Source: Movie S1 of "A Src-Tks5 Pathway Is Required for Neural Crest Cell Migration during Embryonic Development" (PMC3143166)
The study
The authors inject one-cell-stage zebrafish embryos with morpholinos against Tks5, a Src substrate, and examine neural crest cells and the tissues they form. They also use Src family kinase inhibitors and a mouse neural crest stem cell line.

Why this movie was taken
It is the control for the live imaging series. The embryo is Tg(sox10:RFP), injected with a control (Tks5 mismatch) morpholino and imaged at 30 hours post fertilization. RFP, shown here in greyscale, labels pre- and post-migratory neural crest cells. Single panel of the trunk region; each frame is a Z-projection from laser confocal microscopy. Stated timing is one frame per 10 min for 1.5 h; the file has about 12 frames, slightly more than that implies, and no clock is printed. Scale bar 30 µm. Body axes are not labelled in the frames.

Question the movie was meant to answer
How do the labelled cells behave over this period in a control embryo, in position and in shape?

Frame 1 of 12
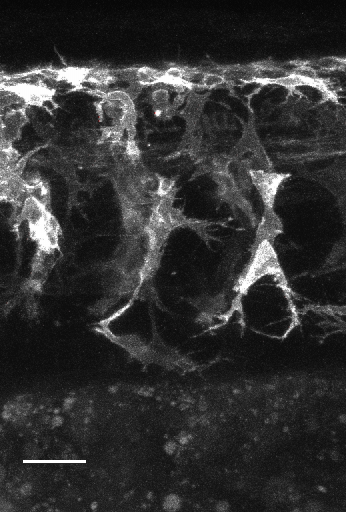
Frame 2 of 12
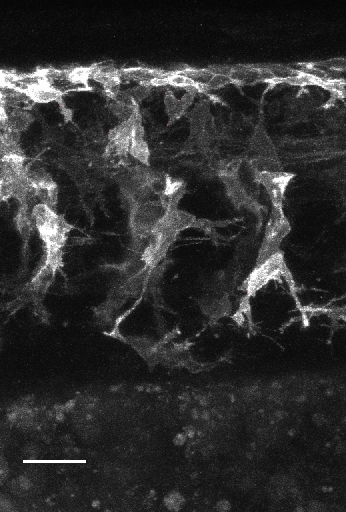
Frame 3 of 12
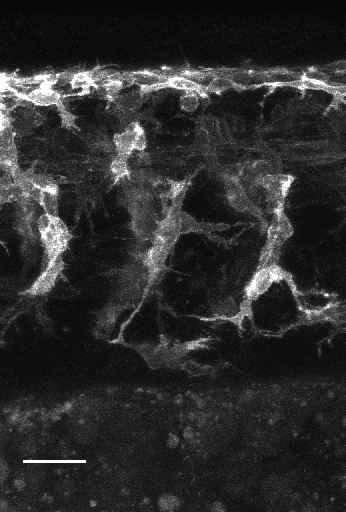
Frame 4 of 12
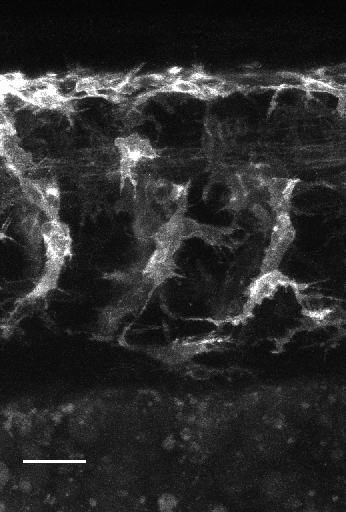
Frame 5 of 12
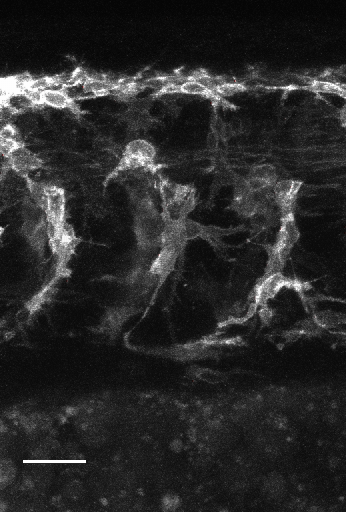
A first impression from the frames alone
Possible hand-over: the third stream's bright ventral cell leaves as the middle stream's lowest cell takes its place. The frames show the middle stream's lowest cell advancing along the body axis, merging in projection with the third stream (frames 6-8) and losing its old link. Over the same period the third stream's bright cell, which first spanned a loop with two arms, compacts (frame 8), shifts ventrally and away from the middle stream (frames 9-11), and is separated from its column by a dark gap in frame 12, next to labelled material entering from the next segment. The notes treat these as separate events. Read together, two lead-position cells may each have shifted one stream over in the same axial direction. In other work, trunk leaders keep their chain and position, so paired displacement in a control embryo would be unexpected. That the two moves are linked is inference, and overlap in projection could mimic either transfer.

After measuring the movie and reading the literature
A crest cell crosses to the neighbouring stream
In one control zebrafish embryo the lowest neural crest cell of one stream crawls along the body until, in projection, it lies at the foot of the next stream, while the cell already there sinks ventrally rather than moving on by a segment, so a linked hand-over between the two is not shown.

Two tests stand against the stronger reading, or are missing. Depth cannot be recovered from Z-projections, so whether the cells touch or join is untested. And a test of contact-triggered retraction failed: the resident's far arm fades as early as the arm facing the newcomer, or earlier.

Trunk neural crest in zebrafish descends in segmental streams, and leaders are reported to keep the front of their own chain in 27 of 30 cases. The first reader suggested that two ventral cells in a control embryo each moved one stream over. One of the two did.

The field slides about 32 px right and 18 px down. With this removed, the middle and third columns stay put, about 53 µm apart. Against that reference the middle stream's lowest cell travels 40-45 µm, loses its link to the middle column at frames 8-9, and from frame 10 appears as a spiny wedge continuous with the foot of the third column. Figure 3D shows the same embryo mirrored with anterior left, so the move is anterior.

The third stream's bright cell becomes compact by frame 8, but its net axial shift is about 2 µm; it moves about 28 µm ventrally. Its apparent departure was mostly drift. The frame-12 gap is partial and clear in one frame, and after frame 9 the cell cannot be told securely from material already beside it.

In the rescue movie S3 a ventral cell moves about 31 µm to the foot of the adjacent stream while another moves ahead of it. But that resident is protruding while the newcomer is still distant, and a third ventral cell moves the opposite way. So neither a cause nor a common direction is indicated. The two Tks5-deficient movies have no cells at this level and test nothing.

The best account, on 2 travelling cells in 2 embryos, is that cells at the ventral limit can move along the axis and come to lie at a neighbour's foot, with rearrangements there that need not be linked. Projection overlap remains a serious rival for the joining, not for the travel. The paper writes of ventral migration, velocity and protrusions; its Figure 3D shows part of the movement without comment. Crossing somite boundaries and joining adjacent chains is described under Notch inhibition. What is left is a modest control-embryo instance at the ventral end. Nuclear-labelled 3D tracking would settle it.

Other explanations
(1) Overlap in projection, about 25%: the travelling cell is at another depth and only looks joined to the third column. For: Z-projection, dim out-of-focus cells in the same place. Against: spiny outline and continuous grey level to the column in frames 10-12. It would remove the transfer, not the travel. (2) True hand-over with arrival displacing the resident, about 5%: for it, only the rough coincidence at frames 5-7; against it, checks. (3) Identity swap between frames, about 10% as main account: the bright cell becomes the foot of the column and the ventral bright cluster belongs to the next segment; for it, the component split at frame 10 and the network already present from frame 5. (4) Drift: rejected for the middle cell, accepted for most of the bright cell's apparent rightward move. (5) Rounding for division at frame 8, with both arms withdrawn: fits the loss of both arms, not tested, no nuclear label and no daughters resolved.

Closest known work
Nearest opened: PMC9129880 (passages). Under Notch inhibition, zebrafish trunk crest cells stalled at the neural tube/notochord boundary repolarise anteriorly or posteriorly, cross the somite boundary and sometimes join adjacent chains. Same: axial turning and joining the next chain. Different, and what is left as new: here 1 cell does this (joining in projection only) at the ventral end in a control-morpholino embryo. PMC4893160 (passages opened): trunk leaders keep the front in 27 of 30; about position within a chain. PMC9214262 (passages opened): the leader's distal daughter stops beside the dorsal aorta and forms the sympathetic ganglion clonally; lasting transfer between streams would complicate this. PMC5536867 and others on contact inhibition in neural crest (abstracts only). PMC4586040 (passages opened) cites Kasemeier-Kulesa 2005 and the Eph/ephrin study on chick sympathetic ganglia; I recall mixing between neighbouring ganglion sites there, but did not read those papers, so it is a lead, not a test. PMC2914176 and PMC6633505 were unavailable.

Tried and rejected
Contact-triggered retraction: tested by comparing near and far arms and not supported. Both cells shifting one stream over: rejected for the resident. A single axial direction: not supported. Yolk-based drift (about 15 px) is smaller than tissue drift and was not used. Automated trace of the resident's left tip jumped between filaments. The newcomer's threshold front after frame 6 and the right-network edge fuse with neighbours, and the S3 newcomer edge fails from frame 8; none of these values is used. S2 and S4 rejected as negative controls.

